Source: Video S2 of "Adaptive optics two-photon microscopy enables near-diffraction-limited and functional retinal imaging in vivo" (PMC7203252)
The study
The authors build a two-photon fluorescence microscope with adaptive optics (AO), which measures optical aberrations from a fluorescent guide star in the retina and corrects them with a deformable mirror. They use it to image the retina of living, anaesthetised mice through the pupil.

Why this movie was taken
It is part of the functional calcium imaging of retinal ganglion cells. ICR mice were injected in the eye with AAV9-hsyn-GCaMP6s about three weeks earlier; GCaMP6s (grey) gets brighter when calcium rises. In these recordings a blue LED flash of about 10 ms was given every 10 s; the flashes are not labelled in the frames shown. Left, "Sys AO": only microscope aberrations corrected, labelled "Signal x6" (presumably display brightness multiplied by six). Right, "Full AO": microscope and eye aberrations corrected. Presumably the same field, recorded separately; this is not stated. Frame rate 3.8 Hz; printed clock 0.00 to 93.86 s. Scale not given.

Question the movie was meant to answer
How do the cells and their calcium signals over time appear under each type of correction?

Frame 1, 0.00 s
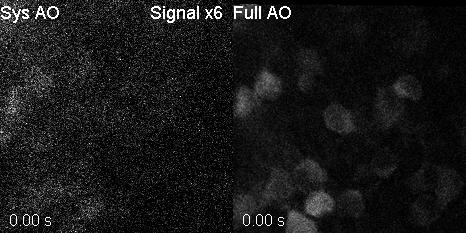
The cells here are neurons of the inner retina, mainly retinal ganglion cells, whose axons form the optic nerve. Photoreceptors detect light and signal through bipolar cells, while amacrine cells shape the message with inhibition. When a ganglion cell depolarises and fires, voltage-gated channels let calcium into its soma; GCaMP6s binds it and brightens, then fades over a second or more as calcium is cleared, so it reports spiking only indirectly. The synapsin promoter is neuron-wide, so some labelled somata may be displaced amacrine cells. The blue flashes probe which cells respond, how strongly and for how long.

At this moment the fully corrected view shows separate, rounded somata at very different brightness: a few strong ones in clusters, others barely above background. Some, such as the isolated central soma, look slightly dimmer inside, as expected if GCaMP6s is largely kept out of the nucleus. One frame cannot separate resting calcium from viral expression or depth relative to focus, so bright cells are not necessarily active, and flash timing is unknown. With the eye's aberrations left in, two-photon excitation is spread out and weakened, leaving only hazy patches even at sixfold gain, from which individual neurons cannot be read.

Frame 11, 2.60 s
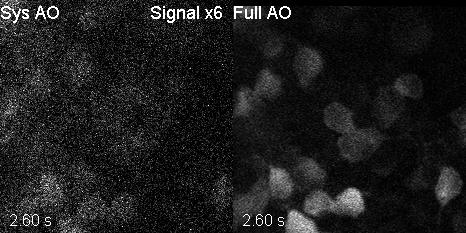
Several ganglion cell layer neurons load with calcium one after another, probably a wave of spiking driven by a flash at or just before the start. Ring-shaped cells lead: the dim soma above the lower pair is near its maximum by 0.8 s, and faint rims beside the right-edge soma brighten by 0.5 s. The right soma of the lower pair follows, half risen by 0.8 s and at its maximum by about 1.6 s, with the pointed soma and the right-edge soma close behind. The upper soma and the pair below the isolated central cell brighten clearly only at about 1.8 to 2.6 s.

The lower pair's left soma does the opposite. It dims by about a tenth at 1.0 to 1.6 s and is back at its starting level by about 2.3 s, so its firing was probably interrupted. Opposite changes in touching cells argue against a focus shift.

The lag of a second or more between cells probably exceeds what GCaMP6s kinetics alone would add, so it suggests different circuits, such as fast ON firing versus delayed firing. A 10 ms flash ends almost as soon as it begins, so the late cells are not simply reporting light offset. Several responders began dim, so starting brightness did not predict response.

With eye aberrations uncorrected, hazy patches brighten at roughly matching places, supporting a shared field, but they blur cell boundaries.

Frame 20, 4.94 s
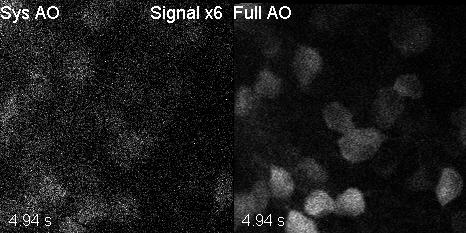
The early responders are starting to recover while slower cells keep loading calcium, so the population response is spreading out in time. In the touching lower pair, the right soma has passed its peak and dims gradually. Its left neighbour, after its early dip, climbs well past its starting level until the two are about equally bright. The pair below the isolated central cell also keeps brightening, peaking at about 4.7 s, while the dim soma above the lower pair fades. Opposite changes in adjacent cells argue against a shared focus or laser-power change.

The fading probably reflects less spiking, with pumps and exchangers clearing calcium and GCaMP6s releasing it slowly. The left soma's continued rise could be a rebound after its interruption, or growing sustained firing to which light from the newly started scanning laser might contribute. No abrupt new wave marks another flash.

With eye aberrations left in, a patch matching the central pair brightens modestly, but its two cells cannot be separated.

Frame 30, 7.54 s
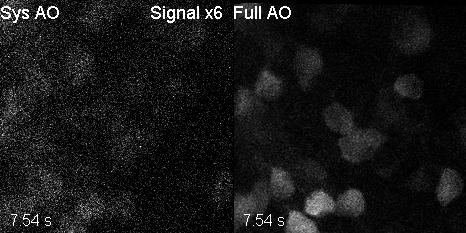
Recovery now spreads through most of the responding population: calcium entry has probably fallen below clearance, and pumps and exchangers are returning somatic calcium toward rest. The pair below the isolated central cell, still loading earlier, turns over and dims gradually. The upper soma, the pointed soma left of the lower pair and the right-edge soma also decline, while the dim soma above the lower pair nearly sinks into background. The right soma of the lower pair loses half of its rise over about 3 s after its peak. In cortex, viral GCaMP6s signals usually halve in about 0.5 to 1.8 s (PMC4177405), so firing or calcium clearance, more than the indicator, probably sets this pace.

The lower pair returns to the order it had at the start: the right soma keeps fading, but its left neighbour stays bright and is clearly the stronger. This fits a cell that is active at rest and was only interrupted, though slower calcium handling is not excluded. The steady upper-left soma, and the large upper-right soma that is still slowly brightening, argue against general bleaching or a laser-power drop. No new wave of rises appears, so the cells are probably still between flashes.

With eye aberrations left in, the central patch weakens too, but the diverging neighbours remain unreadable as individual cells.

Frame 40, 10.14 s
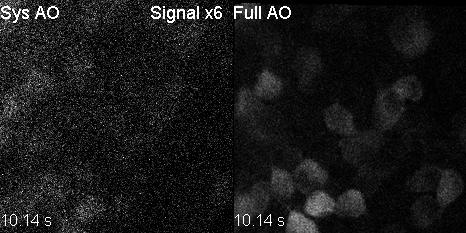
A new wave of calcium entry begins in a subset of neurons while the previous response is still clearing. Between 9.88 and 10.14 s, the dim soma above the lower pair lights up as a clear ring, as does a previously faint neighbour of the small upper-right soma. Two faint cells beside the right-edge soma also emerge. At the same moment the lower pair's left soma drops by over a tenth. Such near-simultaneous changes in separated cells probably mark another flash, about 10 s after the one inferred near the start, driving fast, perhaps ON-type, firing in some cells and interrupting firing in another.

The rings fit calcium-bound GCaMP6s brightening mainly in cytoplasm around an indicator-poor nucleus. More filled somata, including the central pair, fade slowly and keep fading through this onset, now almost to background. Nuclear indicator may slow their signal, but circuit differences could also explain it. The opposite changes argue against a focus shift.

With eye aberrations left in, the haze brightens faintly over the same two ring-shaped cells, but their rings cannot be seen, so the responders cannot be identified.

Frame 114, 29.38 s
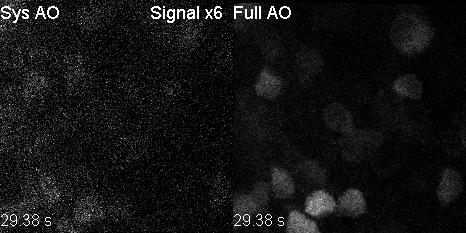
By 29.38 s the retina has finished the response that began at 10.14 s, run through another full one, and its cells are back near the low-calcium state seen at 19.24 s. The onset recurs 10.14 s after the last, so it is probably locked to the flash, with the order set by cell type. The ring-shaped somata light up by 20.54 s, the right soma of the lower pair and the pointed soma surge by 21.84 s, and the central pair rises only by about 22.6 to 23.1 s.

The pair's left soma dims by about 17% as its neighbour surges, is lowest 1.3 to 1.6 s after the onset, and returns to its starting level within about 3.5 s before overshooting. Amacrine inhibition or lost excitation may interrupt its ongoing firing, as in OFF or suppressed-by-contrast cells. In isolated mouse retina, one such type has high baseline activity that light increments push below baseline (PMC11717361).

Slower changes run underneath. The left-edge soma beside the upper-left cell began bright and has lost most of its resting signal, yet still answers each flash. The large upper-right soma has roughly doubled its resting brightness. Adaptation to the scanning laser is one possible cause.

With eye aberrations left in, a patch matching the pointed soma rises and fades, but the left soma's suppression cannot be resolved.

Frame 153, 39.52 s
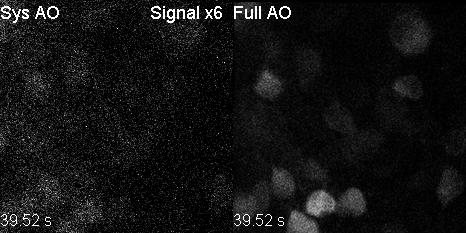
The retina repeats the same ordered calcium response, the fourth counting the one under way at the start, so each neuron's timing looks like a stable property of its circuit, probably locked to the flash. By 31.20 s the ring-shaped somata and the lower pair's right soma have already loaded calcium. The upper soma and central pair follow by 32.76 s. The ring cells also empty sooner, one beside the right-edge soma within about 3 s and the soma above the lower pair by about 36 s, while the central pair still glows. This fits briefer firing versus delayed, longer firing.

The pair's left soma again dims, lowest at about 31.7 s, is back at its starting level by about 33.3 s and overshoots near 35 s, strengthening the case for suppression followed by rebound. The large upper-right soma dips in step by nearly a fifth, about as deeply in proportion, and the upper-left soma dips more weakly. All three stay bright near rest, probably through ongoing firing, though high GCaMP6s expression could contribute. The central pair begins to rise just as these cells recover, so both may be released together.

With eye aberrations left in, the patch matching the left soma does not clearly fade; it merges with the haze that brightens around it, then stands out again near 35 s.

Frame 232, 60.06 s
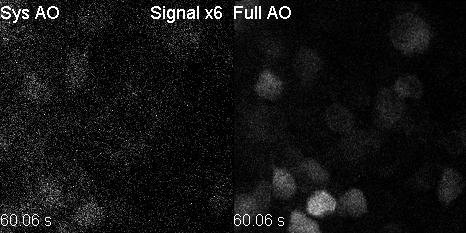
The retina returns to nearly the same pre-response state after two more flash periods, and the order of firing holds, but not every cell keeps its response size. In the later period, the ring-shaped neurons have already loaded calcium at 51.22 s. The pointed soma and the lower pair's right soma are strongest near 52.52 s, and the upper soma and central pair follow by 53.82 s. The lower pair's left soma dims in step and is back by about 54 s; the upper-left soma again does so, recovering only by about 57 to 58 s.

The right soma of the lower pair now rises about a sixth less than in the previous response, while the pointed soma's response does not shrink. The fast cell next to the small upper-right soma grows instead, with a peak over half as bright again as at 30 to 40 s, and it still glows at 60.06 s when the central pair is almost gone. Changes in opposite directions argue against a general loss of indicator or laser power, and suggest cell-specific adaptation, though a slight shift in depth could favour some cells.

With eye aberrations left in, patches matching the pointed and upper somata brighten in turn, but ring cells remain unresolved.

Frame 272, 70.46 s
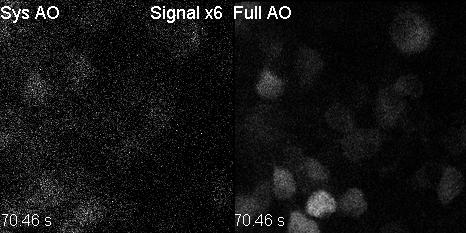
The retina completes another full response with its sequence intact, though the lower pair's right soma weakens further: its rise is about a fifth smaller than in the last response. At 61.88 s the fast ring-shaped cells, the pointed soma and the right soma are already loaded with calcium. The central pair and upper soma follow by 63.44 s. The lower pair's left soma dips and recovers by about 64 to 65 s, then overshoots, while the upper-left soma returns only near 68 to 69 s, suggesting that suppression also has cell-specific timing.

The fast cell next to the small upper-right soma peaks late, stays bright beyond 65 s and leaves a faint glow at 70.46 s, so its prolonged signal repeats, through longer firing or slower clearance. Its response has again grown. The isolated central cell also brightens modestly, by about half over its resting level by 63.44 s, and fades, so it is a weak responder.

With eye aberrations left in, central haze brightens early. The upper-left patch first brightens with the haze around it and only then dips, so its suppression is partly masked, and cells around the centre still merge.

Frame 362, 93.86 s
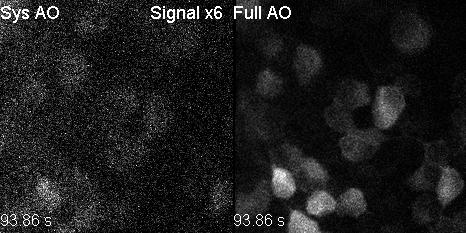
The retina runs through two more responses and launches another, so its circuits still follow their ordered programme after about 90 s, but with uneven strength. The lower pair's right soma now rises only about a third as much as in the first responses, while the pointed soma keeps most of its response. Most responders, loaded with calcium at 83.72 s, drain toward rest by 89.96 s. Just after 91.26 s, rims return in the dim soma above the lower pair and in the fast cell next to the small upper-right soma. The pointed soma surges by 92.56 s and the right soma rises weakly with it; the central pair and upper soma follow only at about 93.1 to 93.9 s.

The lower pair's left soma dims again as its neighbour rises, which fits repeated suppression. A soma bordering the isolated central cell behaves more transiently: bright at 83.72 s, down to about a third of its rise by 86.32 s and back at 92.56 s. This probably reflects a short burst, whereas the fast cell stays bright for longer. The small upper-right soma beside that fast cell has almost faded out.

With eye aberrations left in, the pointed-soma patch fades and returns, but the haze gives no border between the brief responder and its longer-lasting neighbours.

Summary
Photoreceptors pass light signals through bipolar cells, with amacrine cells adding inhibition. Ganglion cell layer neurons turn this into spiking, which GCaMP6s reports indirectly as slow somatic calcium signals. Ten responses begin 10.14 s apart, starting at 0 s. A single image is repeated at each onset, probably where the flash itself was hidden, which supports one response per flash. Ring-shaped cells are half risen within about 0.5 s, the pointed soma and the right soma of the lower pair at about 0.8 to 1.0 s, and the central pair and upper soma only at about 2.1 to 2.3 s. Most then drain toward rest over several seconds, probably as firing falls and calcium is cleared. The lower pair's left soma and the large upper-right soma instead dip by about 12 to 20% and recover, as if suppressed. Cell order persists to 93.86 s, but response size does not: the right soma's rise falls to about a third of its first size, the pointed soma stays strong, and the fast cell beside the small upper-right soma grows.

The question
The movie answers the comparison clearly. With full correction, neurons appear as separate somata, some with darker interiors, and each shows its own onset, duration or dip. With only microscope aberrations corrected, tissue looks hazy even at sixfold gain. Many patches still rise and fade at the right times, so activity is not lost, but the changes are diluted: relative to its pre-flash level on display, the right soma rises by about 180% with full correction and about 80% without, and the brief responder by about 400% against 150%. Suppression suffers most. The left soma dips in every fully corrected response, whereas its hazy patch mostly stays flat and then rises slightly, probably because light from brightening neighbours is mixed in. These are display values, and the two recordings may be separate, so part of the difference could be biological.

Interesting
1. The lower pair's left soma dims as its neighbour loads, then recovers and overshoots over seconds. It may be an OFF or suppressed-by-contrast cell; a ganglion cell type with high baseline activity pushed down by light is known in isolated mouse retina (PMC11717361). I am sure of the dip, less of the cell type. Longer light steps, inhibitory blockers and electrical recording would test this.

2. The right soma's response shrinks over repeated flashes while other cells hold or grow. The decline appears in both views, each starting strong; if they were recorded separately, the cell had recovered in between, which favours adaptation over permanent bleaching. Cell-type-specific drift of responses has been seen in other two-photon retina recordings (PMC11717361). The cause is still uncertain: sideways drift is tiny and sharpness is stable, but a small depth change or scanning-laser light could contribute. The fast cell and the brief responder grow mainly in the fully corrected view, where depth matters most. Varying flash intervals and imaging a small volume with a calcium-independent label would separate these.

3. The central pair rises more than a second after the fast cells, as the suppressed cells recover. Because the flash lasts only about 10 ms, light offset cannot explain this delay. Rods stay saturated longer after brighter flashes (PMC9880052), so these cells may fire as photoreceptors recover or inhibition lifts, although nuclear indicator could slow the signal. I am confident of the order, moderately so of a circuit cause. Faster imaging with nucleus-excluded GCaMP, varied flash strength and ON-pathway block would test it.

